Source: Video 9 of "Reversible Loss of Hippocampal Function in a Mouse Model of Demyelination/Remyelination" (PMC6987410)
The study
The authors feed mice cuprizone, which damages oligodendrocytes and causes demyelination, then return them to normal diet. They record hippocampal neurons in CA1 and dentate gyrus (DG) weekly through an implanted window. Control mice have the same window but stay on normal diet.

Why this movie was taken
It is a DG recording from a control mouse, for comparison with cuprizone-fed mice. The mouse is a Thy1-jRGECO1a transgenic, lightly anaesthetised, with no stimulus. Single greyscale panel: two-photon fluorescence (1100 nm excitation) of the red calcium sensor jRGECO1a, expressed mostly in projection neurons, here DG granule cells; brighter when calcium rises with firing. The sensor signal is weaker in the nucleus than in the cytosol. The printed clock runs from 0.20 to 199.73 s. No scale bar.

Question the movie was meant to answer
What spontaneous calcium activity do DG neurons of a control mouse show during a 200 s recording, in which cells and how often?

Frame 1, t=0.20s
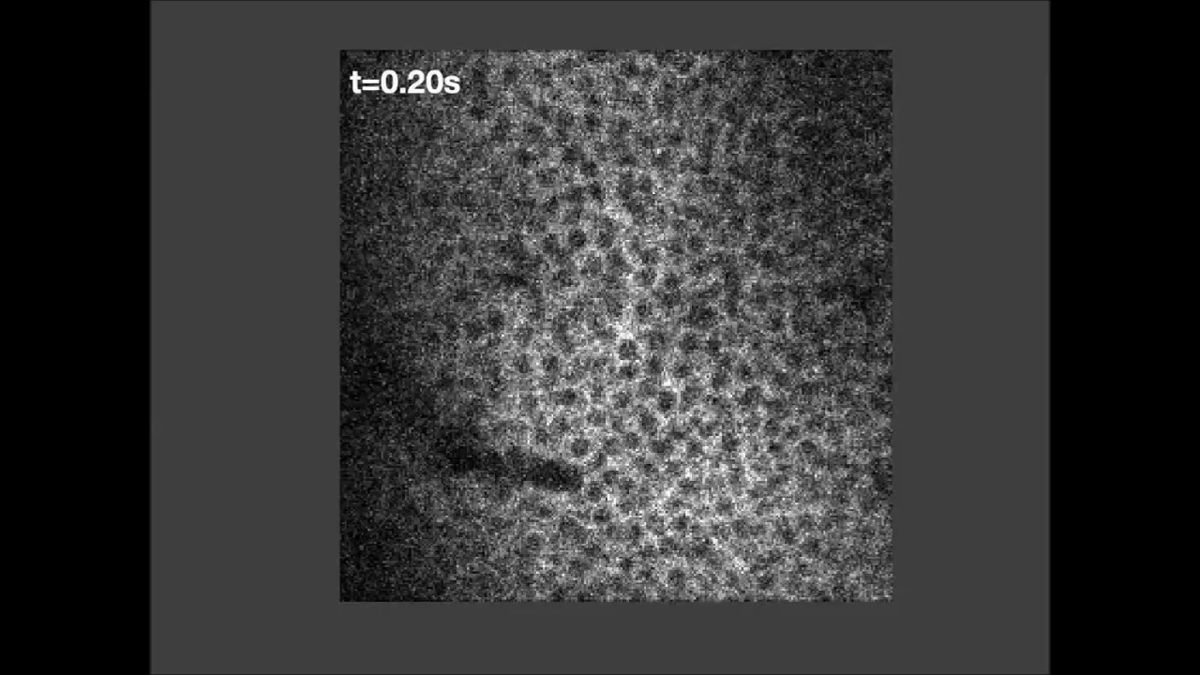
Dentate granule cells lie here in a tightly packed sheet, and most of them look quiet. Each soma is mostly nucleus, from which the Thy1 version of jRGECO1a is kept by a nuclear export signal (PMC6181368), so the cells appear as about 300 dark discs separated by a brighter mesh of thin cytoplasmic rims and neighbouring processes. The elongated dark gap among them is probably a blood vessel, which carries no sensor. The layer fades toward its flanks, perhaps because it curves out of the focal plane, so dimness there need not mean low calcium.

Granule cells receive entorhinal input through the perforant path and drive CA3 through their mossy fibres. In other studies they fire rarely, held back by a resting potential near -70 mV (PMC3909463) and strong local inhibition. When one does spike, voltage-gated channels admit calcium, which binds jRGECO1a and brightens the soma for roughly a second or less, longer after a burst. This control mouse, unstimulated and lightly anaesthetised, should show how often that happens without cuprizone-induced oligodendrocyte damage.

At this moment no soma stands out as strongly active. A few rims near the middle of the layer are brighter, including one around a clear dark nucleus, but a single noisy frame cannot separate raised calcium from higher sensor expression; only a rise and fall over time will.

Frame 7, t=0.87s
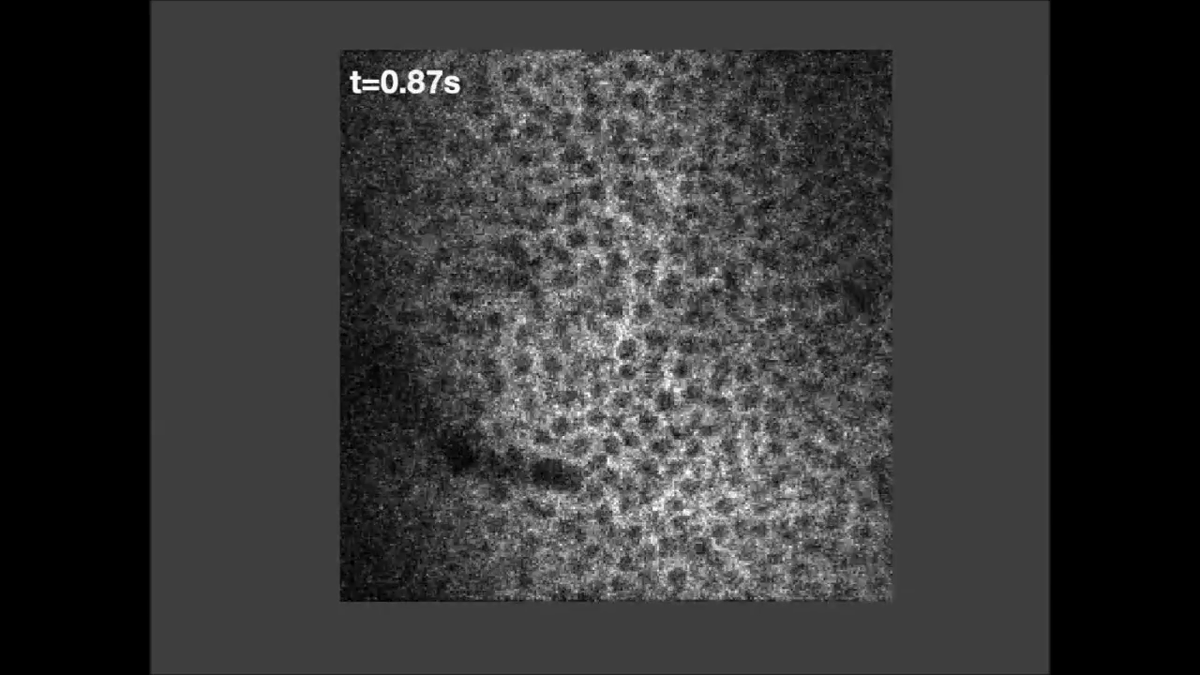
The granule cells stayed quiet over these two-thirds of a second: no soma shows a clear jRGECO1a rise above the flicker between frames. The same rims near the middle of the layer, including the one around the clear dark nucleus, remain the brighter ones without obviously climbing or fading. That favours a standing difference, such as more sensor or a denser bundle of processes in focus, over a fresh spike. The interval is still too short to exclude slowly decaying calcium after a burst.

This silence fits the sparse firing known for granule cells, but it says little about rate, since a cell firing once a minute would usually be silent in so brief a window. The sensor may also miss isolated spikes at this noise level.

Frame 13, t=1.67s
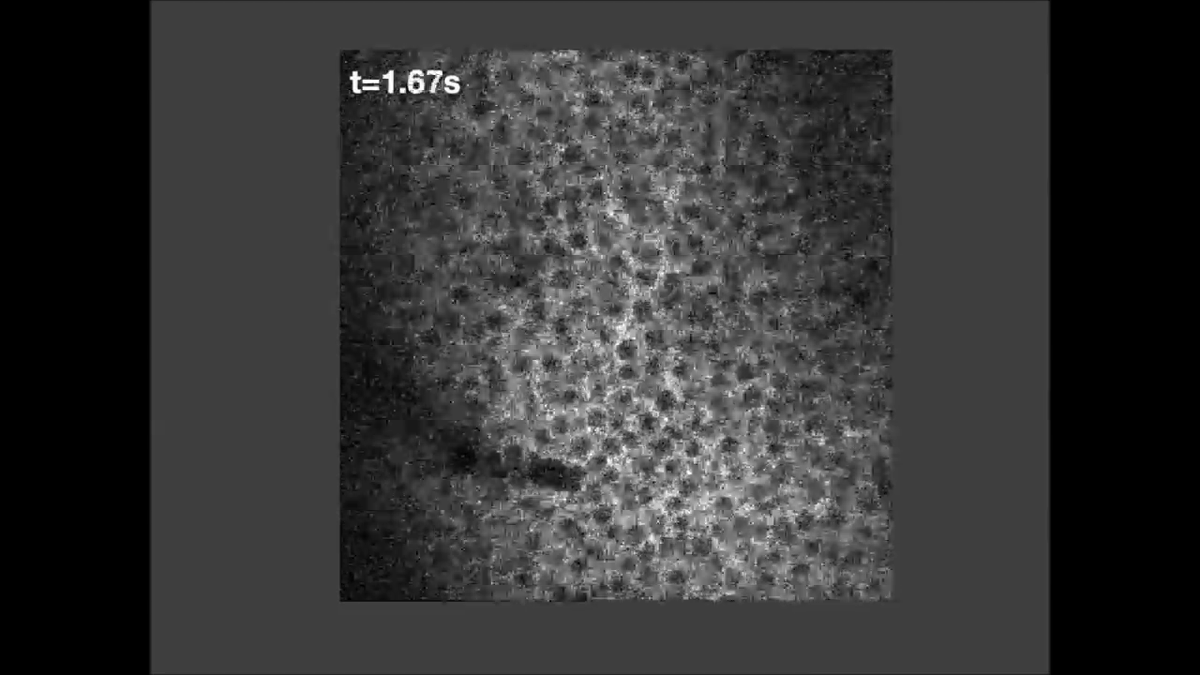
The granule cells again show no clear spontaneous calcium transient: over these 0.8 s no soma brightens and decays against its neighbours. The smoother grain now comes from video compression and could hide a small transient, so only large, burst-driven rises can be considered absent.

The bright rims in the middle of the layer have now held their pattern for about 1.5 s. jRGECO1a usually loses much of its signal within that time after a brief burst, so decaying calcium, which I left open before, becomes less likely, though sustained firing is not excluded. The bright path also runs between several adjoining cells instead of filling one soma, which suggests neighbouring rims or processes, perhaps dendrites, with more sensor or better focus. That would be a standing feature of the tissue, the baseline against which any later transient must be judged.

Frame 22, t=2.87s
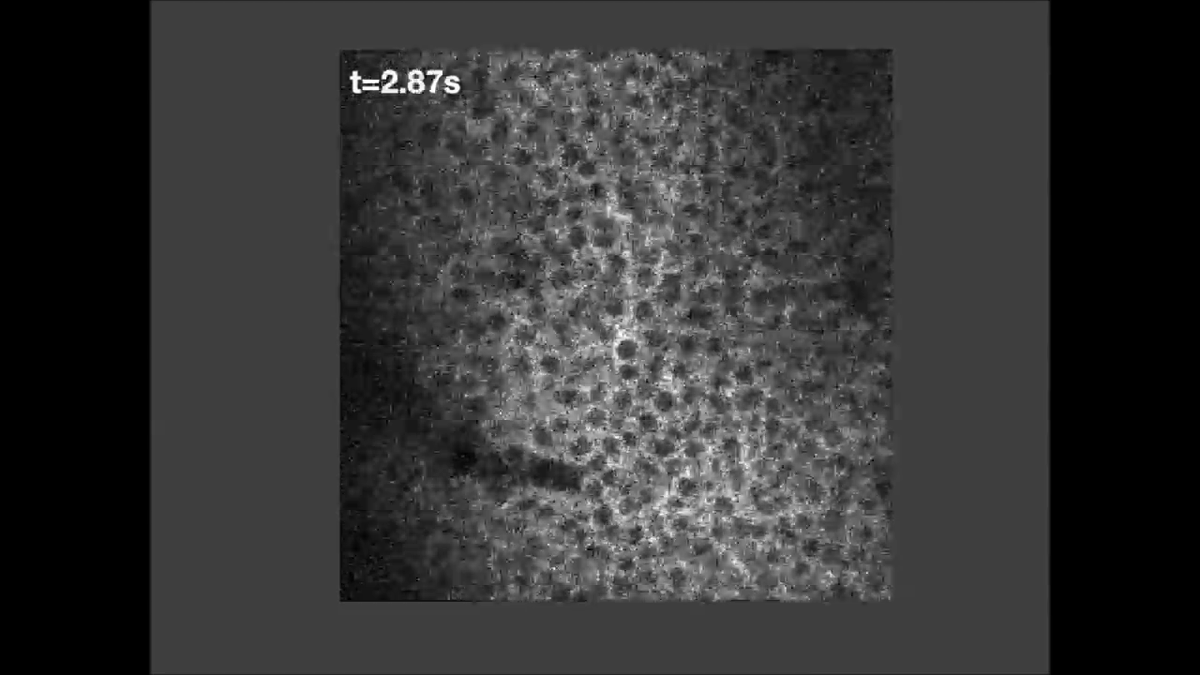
The granule cells remain quiet: over this 1.2 s no soma brightens and decays apart from its neighbours. The nearest candidate is the cell with the clear dark nucleus, whose cytoplasmic rim looks more complete and sharper now, brightest on the side where it meets the bright path. That side was already bright at the start, and the change is no larger than the flicker elsewhere, so I would not count it as firing.

Nearby nuclei also look crisper, and the dark gap, probably a vessel, looks more continuous. Changes shared by cells and a sensor-free structure are not calcium entry into one neuron. The layer does not shift sideways measurably, so noise and video encoding explain them better than breathing or pulse, although a small change in depth cannot be excluded.

The bright path has now lasted almost 3 s, which further weakens the idea of calcium left over from a brief burst. With some 300 cells in view, the lack of large transients fits sparse firing, but the sample is still too short for a rate.

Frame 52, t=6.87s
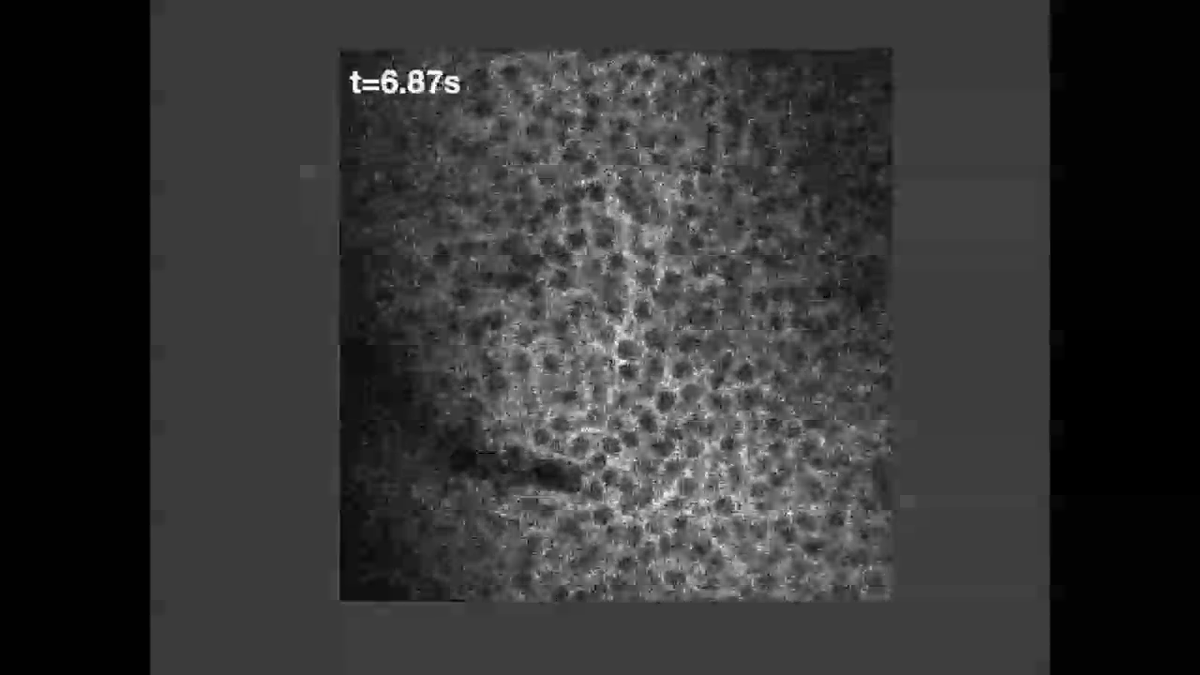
The granule cells remain quiet for another 4 s: no soma makes a jRGECO1a rise and decay that stands apart from its neighbours. The rim around the clear dark nucleus waxes and wanes slightly and is less complete now, but without a sharp onset or steady decay, so noise explains it better than a spike. The bright path between cells has persisted for almost 7 s, further supporting a standing difference in sensor or process density, though steady raised calcium is still possible.

The whole layer has dimmed by about 8% since the start. The cytoplasmic rims and the cell-poor margin dim together, so this is probably sensor bleaching and not a fall in the cells' calcium.

I earlier treated the silence as saying little about rate, but that undersold the population: roughly 300 nuclei are distinguishable, so if each cell independently gave one detectable transient a minute, about as often as granule cells in awake, immobile mice (PMC7987346), some 30 would be expected by now. Large, burst-driven events therefore look rarer than that, consistent with the strong inhibition known for granule cells and perhaps deepened by anaesthesia. Single spikes or brief, weak transients could still go unseen.

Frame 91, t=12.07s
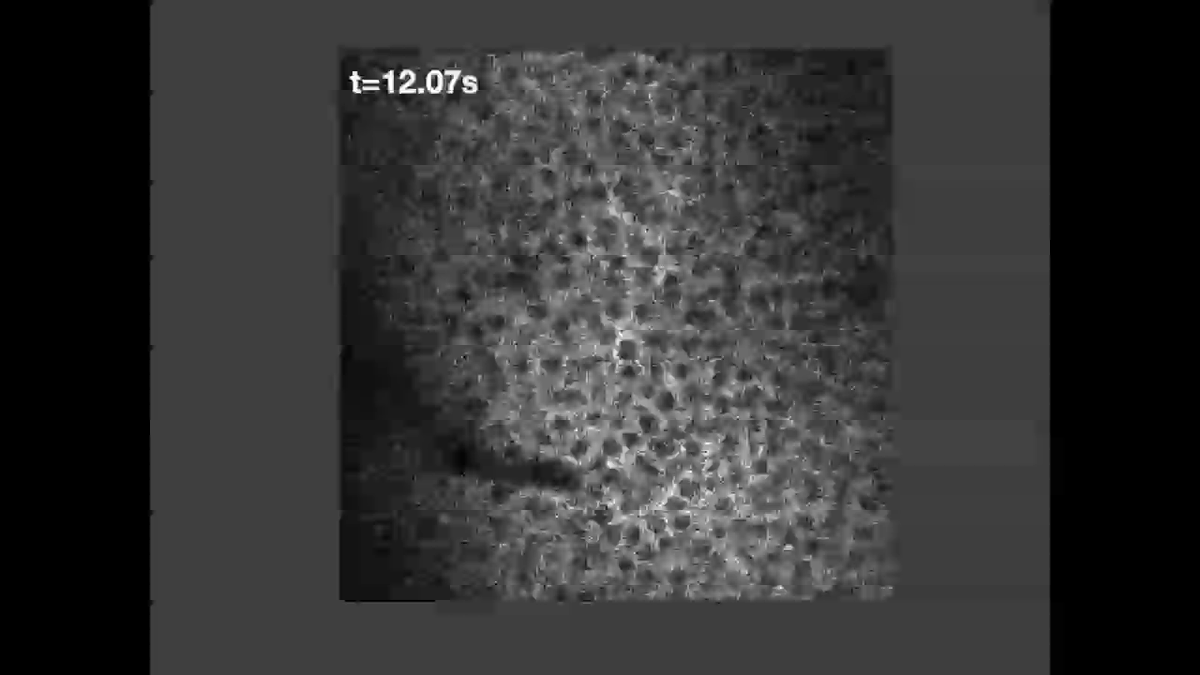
The granule cells stayed silent for another 5 s: no soma shows a jRGECO1a rise and decay that separates it from its neighbours. The cell with the clear dark nucleus is again the best candidate, because its rim dims midway and then looks bright once more, strongest where it meets the bright path. But it returns only to about its earlier level, and its rim flickers no more than those of other granule cells, so I would not call it firing. That rim has now stayed relatively bright for 12 s, which fits a cell with more sensor or better focus; tonically raised calcium would look similar. Coarser video encoding at 12 s, which softens nuclei and vessel together, does not report calcium.

The continued silence fits strong inhibition and sparse firing. A strong transient spread across a soma should have stood out at this sampling, so the population is firing well below one large event per cell per minute. Weak or very brief transients could still be lost.

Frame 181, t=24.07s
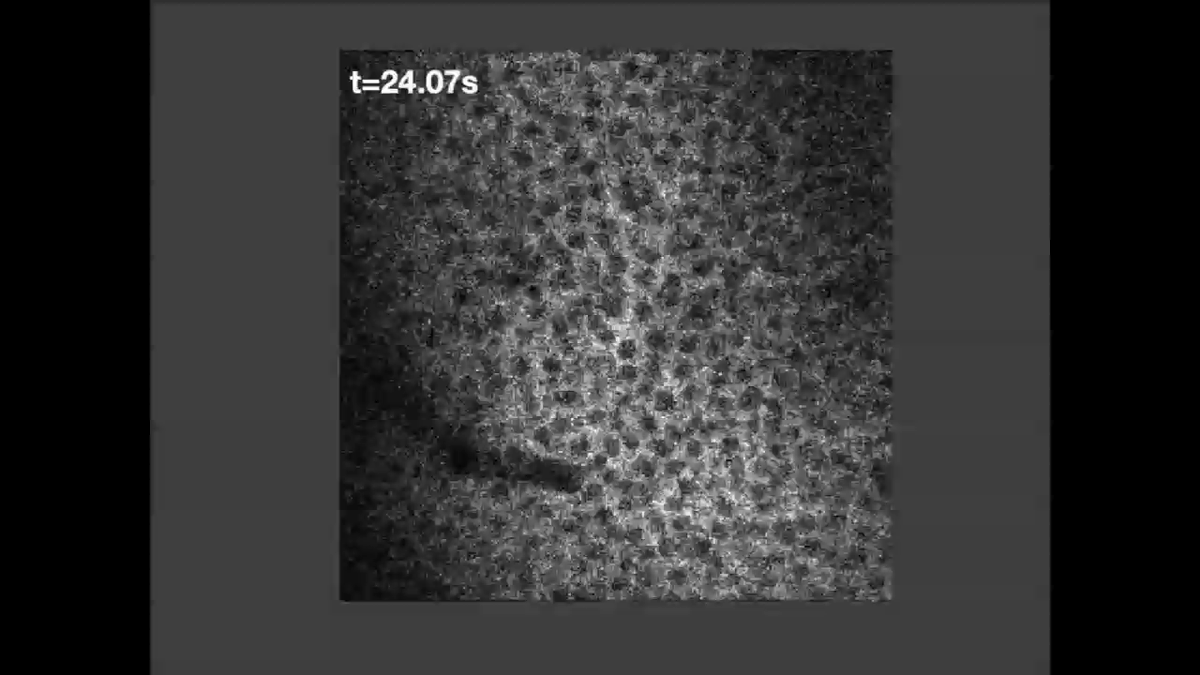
The granule cells stayed quiet for another 12 s, with no soma showing a jRGECO1a rise and decay distinct from its neighbours. The nearest candidate is a short stretch, probably a dendrite or cytoplasmic rim, at the far end of the bright path from the cell with the clear dark nucleus. It stands out from about 12 to 16 s and is no longer distinct by 18 s. Local calcium entry could do this, but it fills no soma, and the excess is no larger than the flicker seen there at other times, so I would not count it as firing.

The cell with the clear dark nucleus still has its brightest rim against the path after 24 s, which favours a standing difference in sensor or focus, though tonic calcium is not excluded. The grain sharpens across the whole layer from about 20 s, probably an encoding change, so the crisper nuclei do not report calcium. Strong transients spread across a soma look absent from this stretch; weak or very brief ones could be missed.

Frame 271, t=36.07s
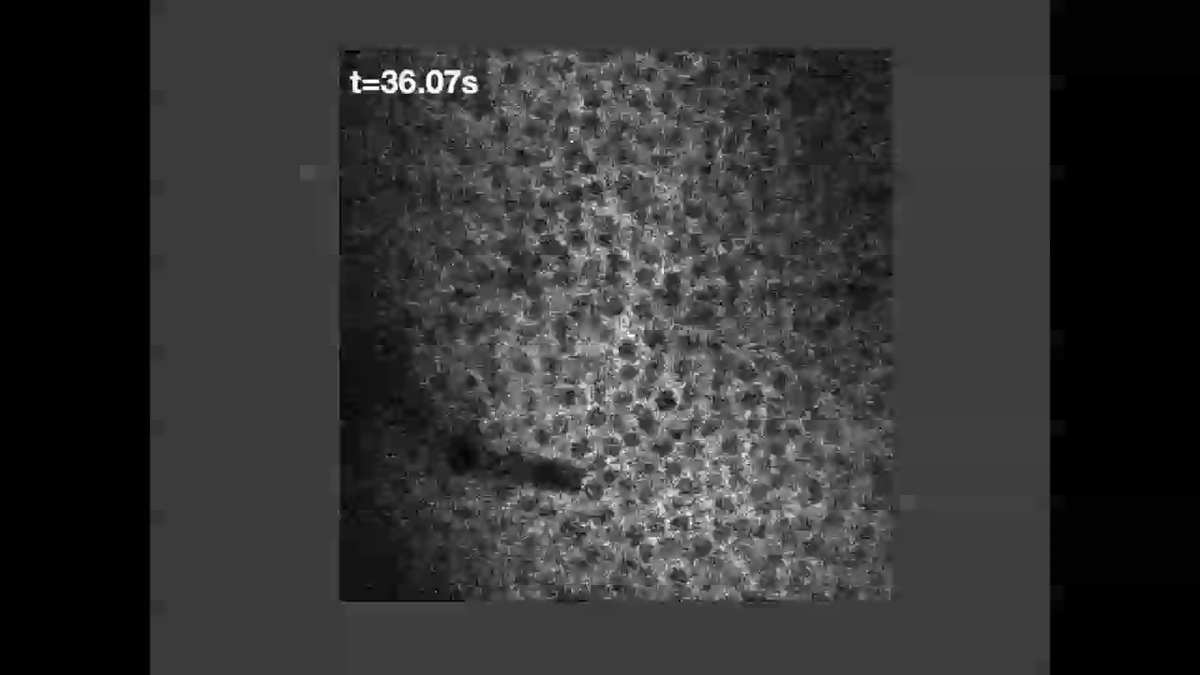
A small site in the granule cell layer, among somata well beyond the end of the probable vessel, gave a brief calcium transient. Its jRGECO1a signal rose by about a third at 27.8 s and was back near baseline by 28.6 s, while the cells around it did not change. The spot is only about half a cell wide, so it is probably a process or the edge of a soma whose centre lies out of focus. A rapid rise followed by decay within a second is what a spike or short burst, or local dendritic calcium entry, would give; the movie cannot separate these.

No whole soma brightened and decayed in these 12 s. At the far end of the bright path a curved stretch stands out at about 28 s and is less distinct by 30 s, but the excess is close to the usual flicker there, so I would not count it. A nucleus a short way beyond the cell with the clear dark nucleus looks slightly darker from about 32 s. Because nuclear signal is already low, this is more likely a focus or encoding change than a fall in calcium.

The path itself persists at 36 s, again favouring standing structure. Activity is present but very rare.

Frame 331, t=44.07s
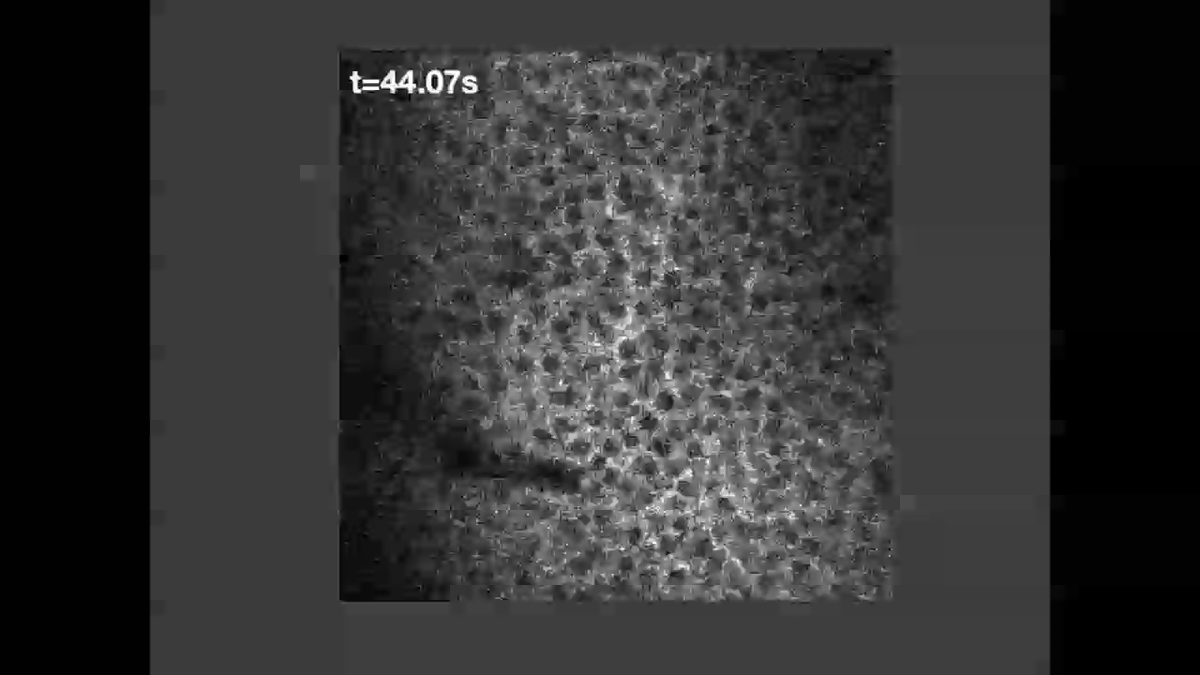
The granule cells stayed quiet for another 8 s: no soma shows a jRGECO1a rise and decay clearly its own. The nearest candidate is a cell along the bright path, whose rim forms a fuller ring around its nucleus at about 43 s and is less distinct a second later. A brief calcium transient could look like this, but the rim of the clear-nucleus cell sharpens and softens with it and the excess is within ordinary flicker, so noise and encoding are more likely.

The probable vessel supports that reading. It carries no sensor, yet by 44 s it looks narrower and softer-edged, while the especially dark nucleus noted at 36 s stands out less. The cells have not shifted sideways, so this is coarse video encoding, not tissue movement or a change in activity.

The bright path has now persisted for 44 s, as standing structure should. Prolonged, strong bursts remain unseen, while weak or very brief transients could still be missed.

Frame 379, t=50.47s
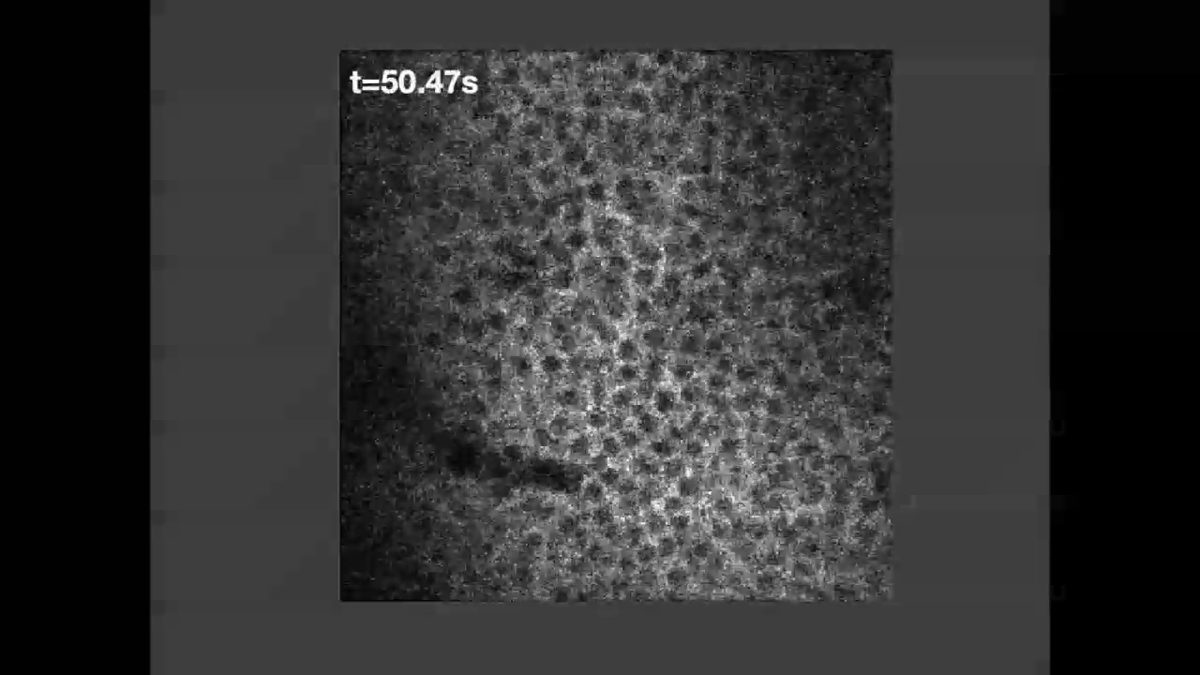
The granule cells stayed mostly silent for another 6.4 s, with no jRGECO1a rise and decay that I would call firing. The cell with the clear dark nucleus is the best candidate: its rim forms a nearly complete bright ring at about 45 s, weakens, is full again near 48.5 s and is less distinct by 50 s. Two weak calcium transients could do this. However, its nucleus looks darker and sharper as the ring appears, and nearby nuclei sharpen too, which fits better contrast more than calcium entry, since calcium should not darken the nucleus. Over time this rim flickers no more than those of other granule cells.

The probable vessel is wide and dark again by 45 s and stays so, while the nuclei keep their arrangement, as expected if only the encoding had changed at 44 s. Encoding probably also produces the finer grain across the layer at 50 s, so it does not signal population activity.

